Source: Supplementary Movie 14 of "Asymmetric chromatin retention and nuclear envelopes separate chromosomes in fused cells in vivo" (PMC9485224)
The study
In intact, dissected brains of third-instar Drosophila larvae, the authors use a 532 nm pulsed laser to fuse a neural stem cell (neuroblast, NB) with a neighbouring, smaller, differentiating ganglion mother cell (GMC). They film the resulting hybrid cells to ask how chromosomes from the two cells behave during division.

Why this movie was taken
It follows the nuclear envelopes in a wild-type NB-GMC hybrid cell. Lamin::GFP marks the nuclear envelope (cyan in the merge; the paper's matching figure also shows it alone in white). Cherry::Jupiter marks microtubules (white). The opening title card says a green arrow marks the NB nuclear envelope and a red arrow the GMC nuclear envelope. The last frame is one greyscale panel, apparently the nuclear envelope channel alone; whether the merge is shown before it or in another layout is unsure. Spinning-disc confocal, 60x objective. Scale bar 5 µm. The printed clock (h:mm:ss) ends at 0:40:00; its starting value and the frame interval are not known here.

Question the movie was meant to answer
What happens to the nuclear envelopes of NB and GMC origin as a hybrid cell goes through mitosis?

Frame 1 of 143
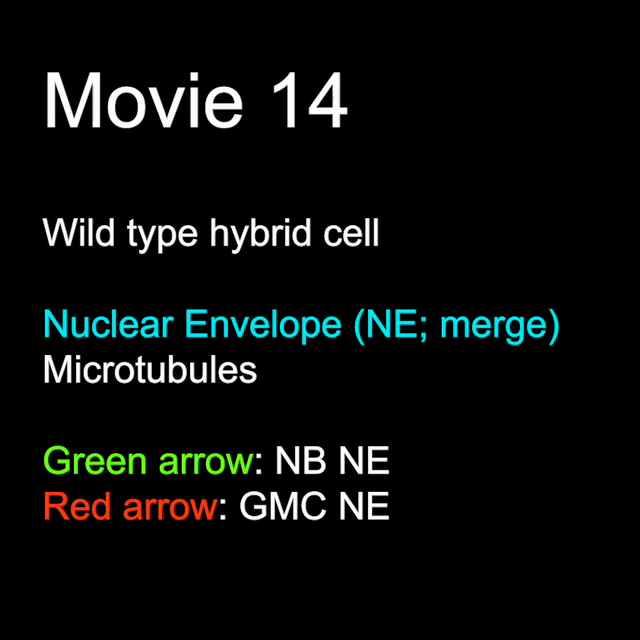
The system is a hybrid cell made by laser-fusing two related cells in an intact larval fly brain. One is a neuroblast, a large stem cell that divides asymmetrically, renewing itself and budding off a small ganglion mother cell (GMC). The other is a GMC, which normally divides once more to give neurons or glia. Fusion should put two nuclei with different histories, and possibly different cell-cycle timing, into one cytoplasm.

Each nucleus is enclosed by membranes lined by a lamin meshwork, which Lamin::GFP reports. Cherry::Jupiter binds microtubules, so it should reveal centrosomal asters and the spindle. At mitotic entry, kinases such as CDK1 loosen the lamina and open the pores so that microtubules can reach the chromosomes. In other work on fly neuroblasts this breakdown is only partial: envelope remnants surround the spindle well into mitosis, and nuclei re-form after anaphase.

The experiment asks whether both envelopes open together under shared cytoplasmic signals or keep separate timing, and whether remnants could keep the two chromosome sets apart. Lamin loss alone will not prove that the membranes are gone.

This frame is a title card naming the wild-type hybrid and the arrows for each envelope. It shows no cell, so fusion and cell-cycle stage cannot yet be judged.

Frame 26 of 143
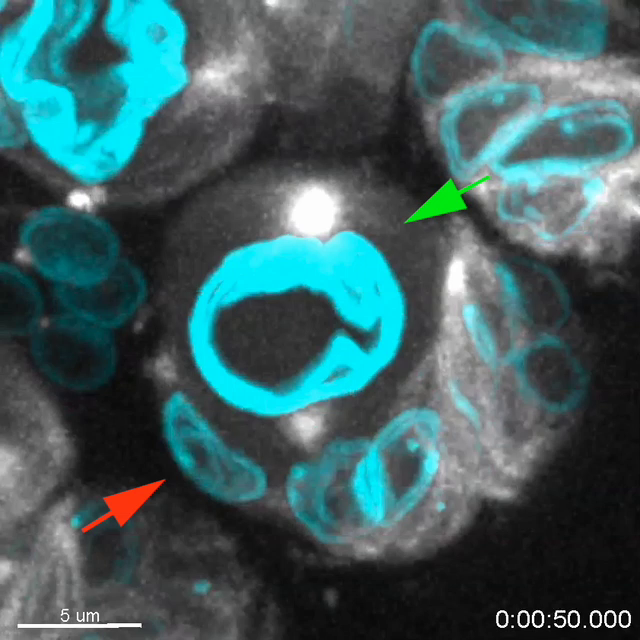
The hybrid cell seems to be in prophase, with both nuclei still closed. The neuroblast's Lamin::GFP shell is continuous, though deeply folded on one side, and Cherry::Jupiter shows no spindle fibres inside it. Two asters already sit at opposite sides of this nucleus, so its centrosomes have separated before the envelope opens. The stronger aster lies over a notch in the envelope, where its microtubules are probably pushing or pulling on the membrane. The weaker aster faces the small progeny nuclei. In other work, the apical neuroblast centrosome stays active while the basal one matures late, which fits this arrangement.

The GMC nucleus is a small crescent against the cell edge, with much weaker lamin signal; the neuroblast's very thick shell is partly display saturation. A faint microtubule focus near it may be a GMC centrosome, which could add a spindle pole. No boundary is visible between the two nuclei, consistent with fusion, but no membrane marker confirms it.

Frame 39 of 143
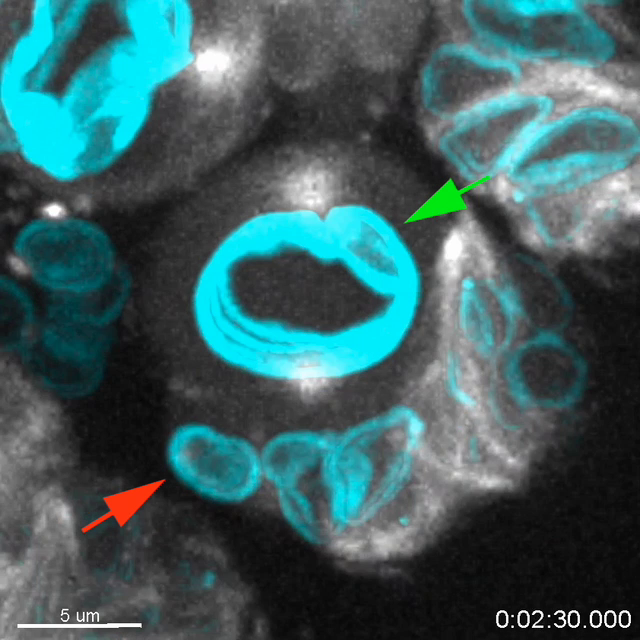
Both nuclei remain closed 100 seconds later, so the hybrid is still in prophase. The neuroblast's Lamin::GFP shell is unbroken and Cherry::Jupiter shows no fibres inside it. The basal aster has brightened by roughly 40% at its peak and nearly matches the apical one, as expected when the basal centrosome matures in prophase (PMC7433902). The neuroblast nucleus has moved away from the GMC side and become flatter along the line between the two asters. The basal aster, previously separated from the shell by a gap, now overlaps its edge, and the notch under the apical aster persists. Dynein at the envelope, pulling on astral microtubules, could draw centrosomes and nucleus together like this.

The GMC nucleus has rounded from a crescent to an oval with a clearer lamin rim, perhaps because the neuroblast nucleus no longer crowds it. However, neighbouring nuclei and asters also changed appearance, so a focus shift could explain part of this, and probably the dimmer apical aster. The faint focus near the GMC nucleus is hardly visible, leaving a GMC centrosome unconfirmed. Neither envelope has yet opened ahead of the other.

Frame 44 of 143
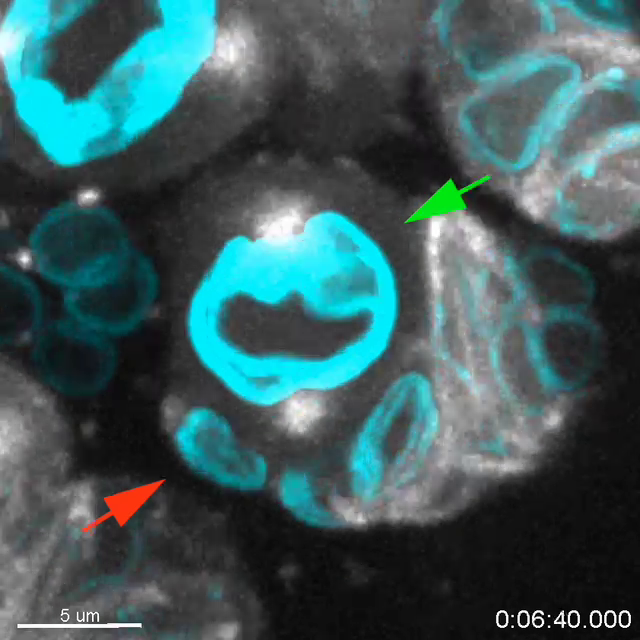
The hybrid is moving deeper into prophase, with both envelopes still closed at 6:40. The basal aster matches the apical one in Cherry::Jupiter signal by 3:20 to 4:10, then falls slightly behind as the apical aster strengthens again, so the late-maturing basal centrosome is now a strong microtubule organiser too. The narrow notch beneath the apical aster has widened into a broad dent, with the lamin behind it bulging into the nuclear interior. Growing microtubules pushing on the envelope, or dynein pulling along it, could do this. The nucleus has rounded up again, so its earlier flattening was transient. Its Lamin::GFP shell remains unbroken, and no microtubules are evident inside.

The GMC nucleus keeps its lamin but has become narrower, with a less distinct rim. Nearby nuclei also changed, so this may be drift in focus rather than lamina loosening. A small microtubule focus at its outer end has reappeared and persisted since about 4:10, strengthening the case for a GMC centrosome.

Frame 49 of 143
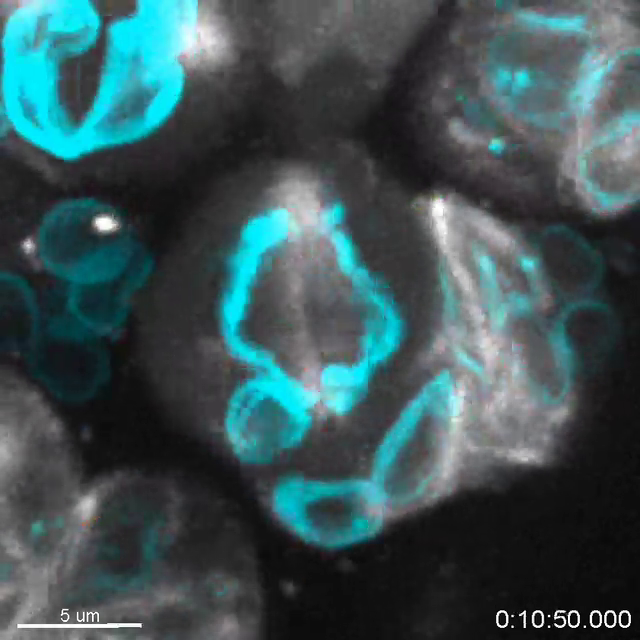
The hybrid has entered mitosis unevenly: the neuroblast's envelope has opened at its poles while the GMC's still looks closed. The two asters first pressed deeper into the neuroblast nucleus, folding its lamina almost flat between them by 8:20. Diffuse Cherry::Jupiter signal inside climbed steadily from 7:30 to 9:10, a fibre bundle linked the poles by 10:00, and gaps in the Lamin::GFP shell now face both poles. CDK1 probably loosened the lamina while the asters strained it where they pressed. Much lamin persists as a thinner shell, now elongated around the young spindle, matching the partial breakdown known in fly neuroblasts (PMC8491657).

A basal bulge of the neuroblast's envelope met the GMC nucleus by 7:30. The GMC nucleus then moved about 2 µm inward from the cell edge as the bulge withdrew, and it now abuts the shell beside the basal pole, perhaps drawn by dynein on that aster's microtubules. Its rim is continuous and clearer, arguing against early lamina loosening, and no fibres are evident inside. Shared cytoplasm therefore has not synchronised the envelopes, perhaps because the GMC nucleus was less ready for mitosis. No third spindle pole is evident.

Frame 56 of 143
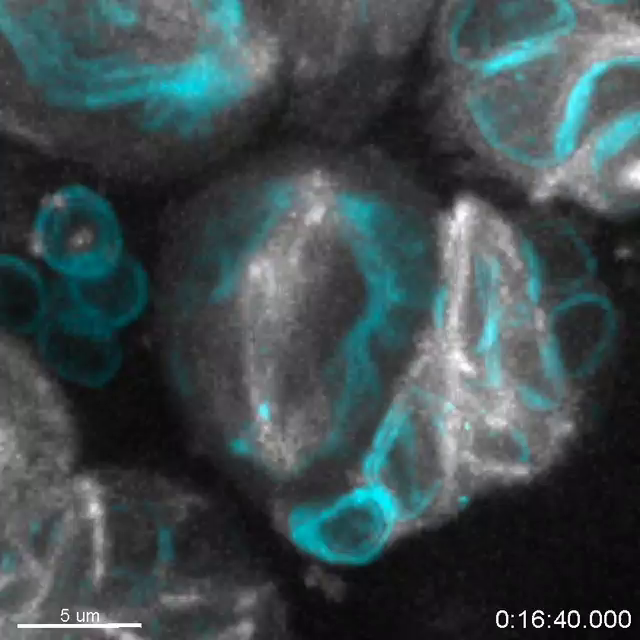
The hybrid has moved into prometaphase or metaphase, and the GMC envelope has now broken down too, about five minutes after the neuroblast's. The neuroblast lamina fragmented into beads by 11:40 to 12:30 while the GMC rim stayed continuous. By 14:10 the GMC rim was a broken network, and by 16:40 only spots remain near the basal pole. Bright lamin in neighbouring progeny argues against bleaching. The shared cytoplasm probably does drive both nuclei into mitosis, but the GMC's responds later.

Microtubules reach the GMC's chromosomes' former compartment as it opens. A small Cherry::Jupiter focus sits at the GMC nucleus's outer edge at 11:40 to 12:30, probably its own centrosome. Signal then appears inside the broken rim at 14:10, forms a bright bundle along its inner border by 15:00, and runs from pole to pole beside the neuroblast spindle by 15:50. This looks like a second, parallel array that would capture GMC chromosomes while sharing the poles.

Faint Lamin::GFP sheets still flank the lengthened spindle, probably marking the membranous spindle envelope, and look interrupted on the GMC side. Focus shifted by 16:40 and chromosomes are unlabelled, so separate capture is not established. No anaphase is evident.

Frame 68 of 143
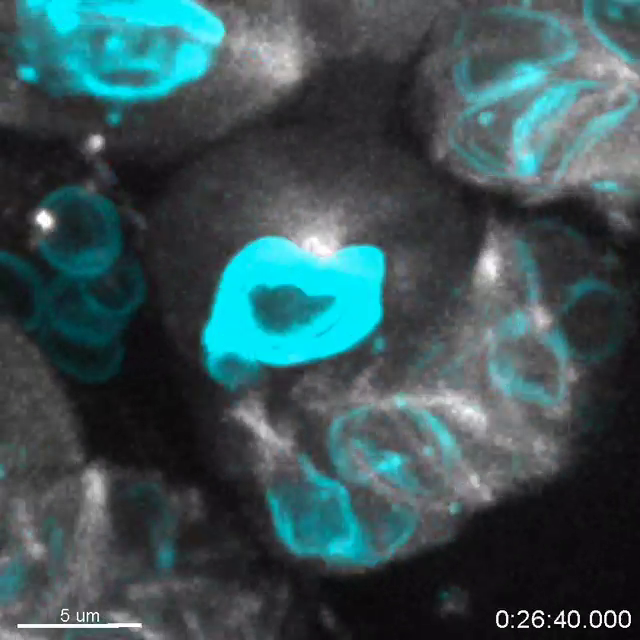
The hybrid has completed anaphase and is rebuilding a nucleus in its large apical daughter, so fusion did not block asymmetric division. The spindle lengthens basally by 20:00. At 21:40 apical microtubules form a flat cap, and the central spindle tapers through a basally placed constriction. Two parallel bundles there at 23:20 thin to a narrow bridge, probably as the cytokinetic ring compacts them.

The spindle envelope's faint Lamin::GFP sheets last until about 21:40. A new teardrop-shaped rim appears by 23:20, then brightens and swells rapidly, as expected when CDK1 activity falls, phosphatases let lamin reassemble and nuclear import resumes. The apical centrosome again sits in a notch.

The teardrop's tail points to the bridge and becomes a weaker-lamin bulb. In another wild-type hybrid of this study, GMC chromatin joins the new neuroblast nucleus as a similar basal tail, whereas the study's unfused neuroblast rebuilds a round nucleus with no visible chromatin tail. The tail here may therefore hold GMC chromatin, though chromatin is unlabelled. One main apical nucleus is visible, with no separate full-sized GMC envelope in this plane. A tapered basal nucleus near the bridge is probably the small daughter's, but older progeny overlap it.

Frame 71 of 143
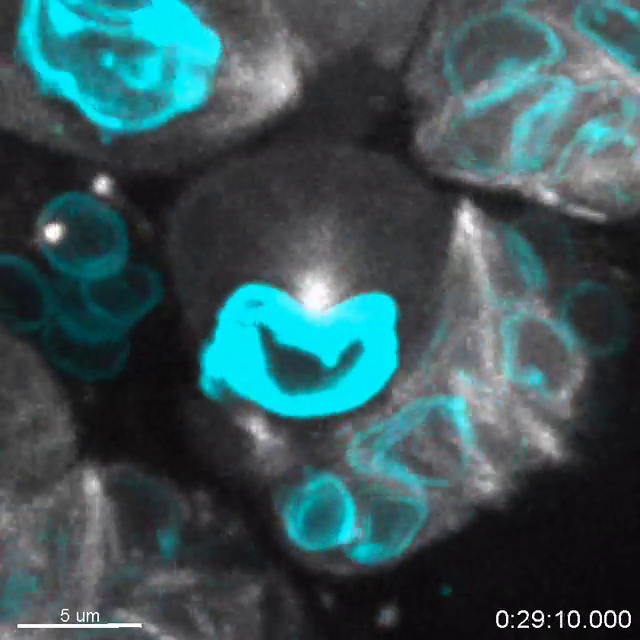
The large daughter is moving from mitotic exit toward interphase organisation, with one main nucleus still evident. Between 26:40 and 29:10 this nucleus and its apical centrosome travel together about 2 µm basally, much farther than neighbouring cells drift. The Cherry::Jupiter aster strengthens, and its haze reaches farther toward the apical cortex. Astral microtubules pushing from that cortex may drive the nucleus down, though dynein pulling it is also possible. The centrosome stays seated in its notch, which deepens until the nuclear interior is crescent-shaped, so the aster is probably loading the envelope directly.

The weak-lamin bulb shortens and blends into the main shell, perhaps as trailing chromatin is drawn in, though it could be leaving focus. Its parental origin remains unknown.

The Cherry::Jupiter bridge compacts to a short midbody-like remnant. The tapered basal nucleus becomes round by 27:30, supporting its identity as the small daughter's nucleus, released from stretching toward the bridge. No separate GMC-derived envelope is resolved in the large daughter.

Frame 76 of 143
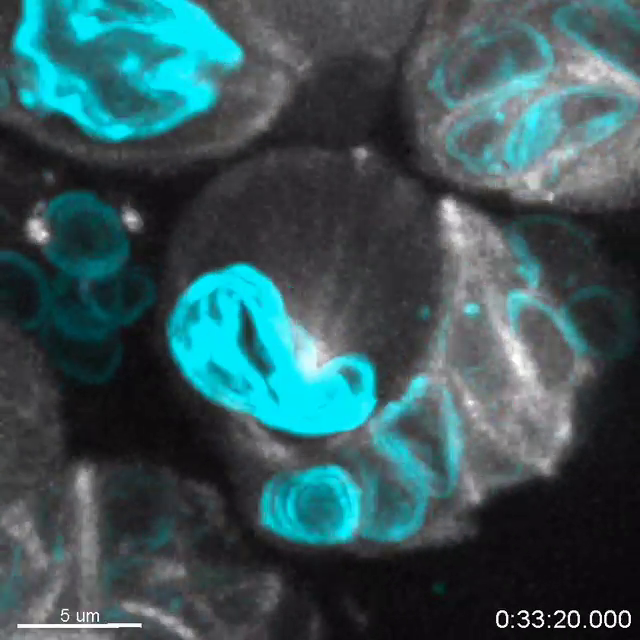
The large daughter's centrosome is now driving into its nucleus rather than travelling with it. The aster moves about 2.7 µm farther from the apical cortex while the nucleus's basal edge shifts less than 1 µm, so the nucleus bends into two unequal lobes and its long axis tilts by roughly 30 degrees. Its interior thins to a slit and pinches shut beneath the aster by 32:30. Long Cherry::Jupiter fibres now reach toward the apical cortex, consistent with microtubules pushing from there while the basal cortex resists. In unfused neuroblasts this centrosome is tethered at the apical cortex in interphase (PMC7433902), and the study's unfused control keeps a flat apical microtubule cap over a rounded nucleus for several minutes after division, so this descent may reflect hybrid geometry.

The smaller lobe encloses a separate dark pocket, visible from 30:00. This could be a folded part of one nucleus or a distinct chromosome compartment; one plane cannot tell, and its parental origin is unknown.

The small daughter's nucleus widens by roughly a third and gains concentric Lamin::GFP rings on one side, while its inner rim hardly grows. Folding or tilt therefore explains this better than growth. The midbody-like remnant fades but persists between the daughters.

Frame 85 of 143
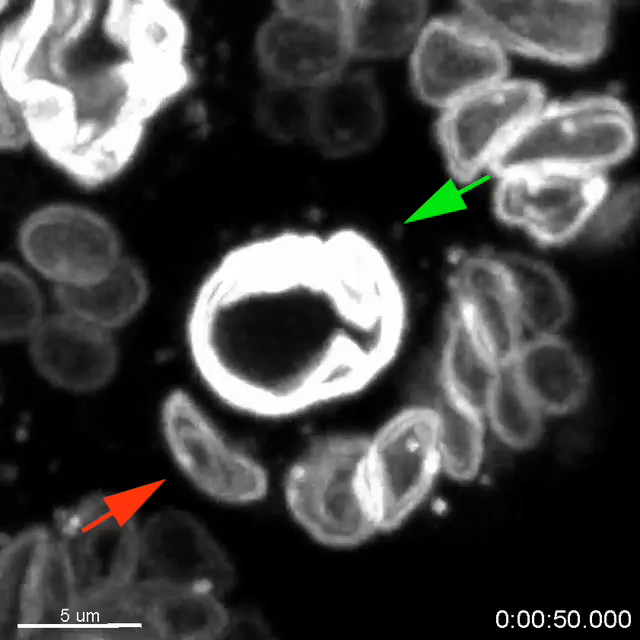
The large daughter keeps turning and reshaping its nucleus around its aster. Between 33:20 and 39:10 the bent nucleus swings until it lies along the apical-basal axis beside the cortex. Its apical end extends about 2 µm, but its long axis does not lengthen, so rotation rather than swelling accounts for the extension; the pinched interior reopens at that end. The Cherry::Jupiter aster dims, though focus may contribute, and now indents the nucleus's flank. The smaller lobe with its dark pocket fades from the plane by 35:50, and a pleated lobe appears beside the aster by 38:20. Because that pocket does not persist in view, it is weak evidence for a separate chromosome compartment. No distinct GMC-derived envelope is resolved.

The clock then resets to 0:00:50, replaying prophase with Lamin::GFP alone. The arrows confirm the earlier identification: the large folded nucleus is the neuroblast's and the crescent at the cell edge is the GMC's. Both rims are continuous; the GMC's lamin matches neighbouring progeny, so its weak signal reflects cell type rather than early breakdown.

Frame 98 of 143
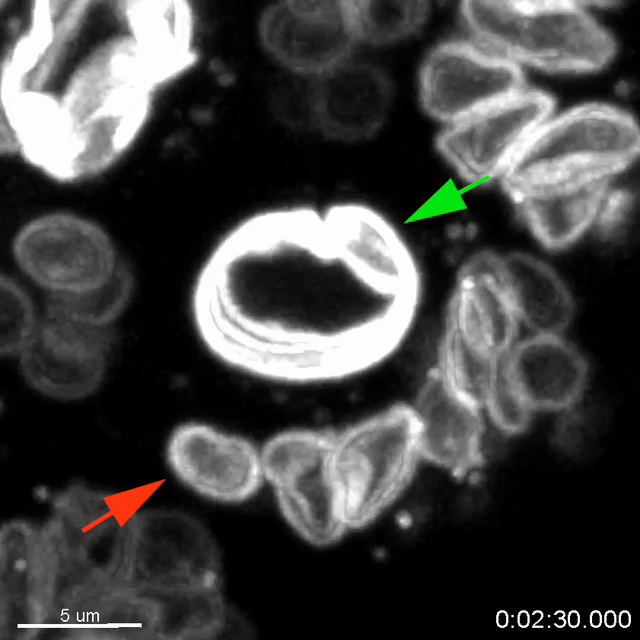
The replay returns to prophase, and between 0:50 and 2:30 both nuclei stay sealed while the neuroblast's envelope refolds. Its deep cleft on the progeny-facing side is no longer in the plane, the nucleus is flatter, and its lamina now appears as several nested layers along the side toward the GMC. Such pleats suggest envelope in excess of what a smooth nucleus needs, which pressing or pulling microtubules could rearrange without tearing it. The interior stays dark, with no sign of lamin dispersing into it.

The GMC nucleus again goes from crescent to oval with an unbroken rim and remains well separate from the neuroblast's. Neighbouring nuclei also changed outline, so focus may account for part of both reshapings.

A fold beside the apical notch encloses a small pocket even though the GMC nucleus lies elsewhere. Folding of one nucleus can therefore produce pocket-like profiles, further weakening the later pocket as evidence for a separate chromosome compartment.

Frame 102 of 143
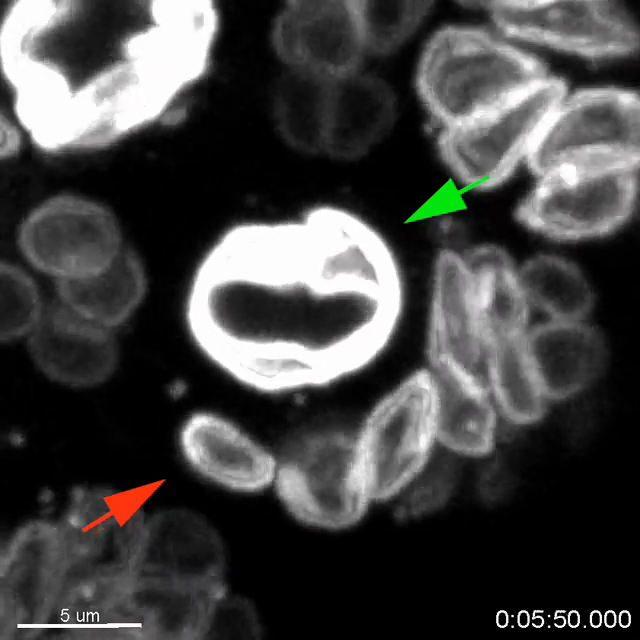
Before opening, the neuroblast's envelope is being folded inward from both pole-facing sides while it stays sealed. Between 2:30 and 5:50 its dark interior thins by about a quarter along the line between the asters. The thinning is not steady: the interior is narrowest at 4:10 and partly recovers by 5:00, while the outer contour becomes slightly rounder. The sharp apical notch broadens into a step. By 5:00 the lamina facing the basal aster bulges inward, and at 5:50 a small lens-shaped gap separates its layers. Opposed asters seen in the merge are probably indenting a slack envelope that can fold without tearing. Display saturation exaggerates the shell's thickness, so its broadening need not mean added lamin.

The pocket beside the apical notch persists and holds more Lamin::GFP signal than the main interior, which suits obliquely cut folded envelope better than a second nucleus.

The GMC nucleus narrows, but its rim is continuous and crisp at 5:50. This favours focus drift over early lamina loosening for the blurred rim noted at 6:40; neighbouring nuclei shift by similar amounts.

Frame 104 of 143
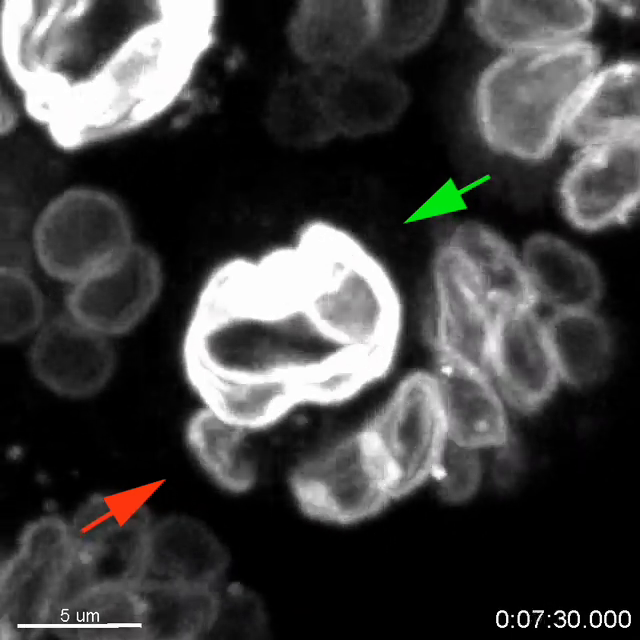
The neuroblast's still-sealed envelope is buckling into lobes as prophase ends. The edge facing the apical aster becomes scalloped, while the opposite edge develops a shallow dent between two bulges. The folded layers there separate into pockets, and the pocket beside the apical notch enlarges. The asters are probably indenting these sides and pushing slack lamina outward around them. Lamin::GFP still surrounds the nucleus, and the cytoplasm remains dark, so there is no sign of large-scale lamina release. A faint haze inside could be early lamin dispersal or an obliquely cut fold.

One basal bulge advances more than 1 µm and meets the GMC nucleus by 7:30, while neighbours shift little that way. The neuroblast's envelope therefore makes the first contact by reaching toward the GMC nucleus.

The GMC nucleus dents at 6:40, then becomes a crescent, hollow toward the basal aster, which may press on it too. Its rim is dimmer and indistinct on that side. Nothing else suggests early breakdown, so tilt or focus is the likelier cause.

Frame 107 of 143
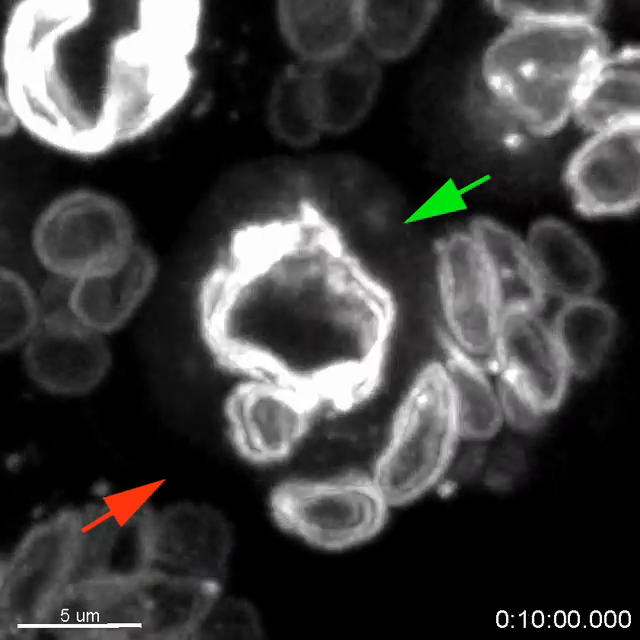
The neuroblast's lamina begins to disassemble while the GMC nucleus stays closed. Opposed asters first squeeze its interior to a slit by 8:20. A faint Lamin::GFP haze begins to enter the surrounding cytoplasm at 8:20 and strengthens through 10:00 as the shell thins, consistent with CDK1 freeing lamin subunits. The interior then springs open, and weak-lamin patches and breaks appear at the apical aster-facing side. The inner wall of the apical pocket crumbles by 9:10 and the basal fold disappears by 10:00, so infolded layers yield while much of the outer shell persists.

The GMC nucleus moves about 2 µm inward, into space the neuroblast's basal bulge vacates, while the next progeny nucleus shifts slightly away. Dynein pulling along basal-aster microtubules could draw it there, so the two nuclei stay in contact. Its rim becomes crisp, doubled and unbroken, arguing against early breakdown. It could be importing released lamin, but progeny rims sharpen too, so focus is as likely.

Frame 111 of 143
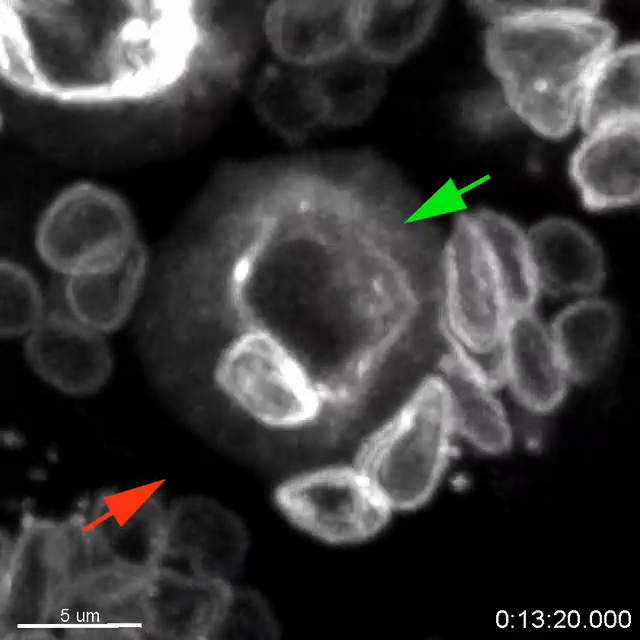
The hybrid now sits in a clearly mixed state: the neuroblast's lamina is almost dismantled while the GMC nucleus stays enclosed. The neuroblast shell beads beside the apical aster by 10:50, then along its flanks, leaving only a faint sheath and one bright patch by 13:20. Cytoplasmic Lamin::GFP rises as the shell shrinks, as expected from subunit release. The spindle region stays darker than the cytoplasm, so the remaining sheath may restrict exchange, or the spindle and chromosomes may simply exclude lamin.

The GMC interior brightens by roughly 40%, mostly after 11:40, while its outer rim and neighbouring progeny change little. A filling interior without a stronger rim suits two explanations. The GMC's own lamina may be loosening into a still-closed nucleus, or lamin released by the neuroblast may be entering through working pores or early leaks. Its rim looks continuous, thickest against the sheath. It slides about 1.5 µm apically and elongates along the sheath, probably drawn by spindle-associated microtubules and dynein.

A neighbouring, presumably unfused neuroblast begins thinning its own shell at about 12:30, roughly three minutes after the hybrid's neuroblast envelope opened.

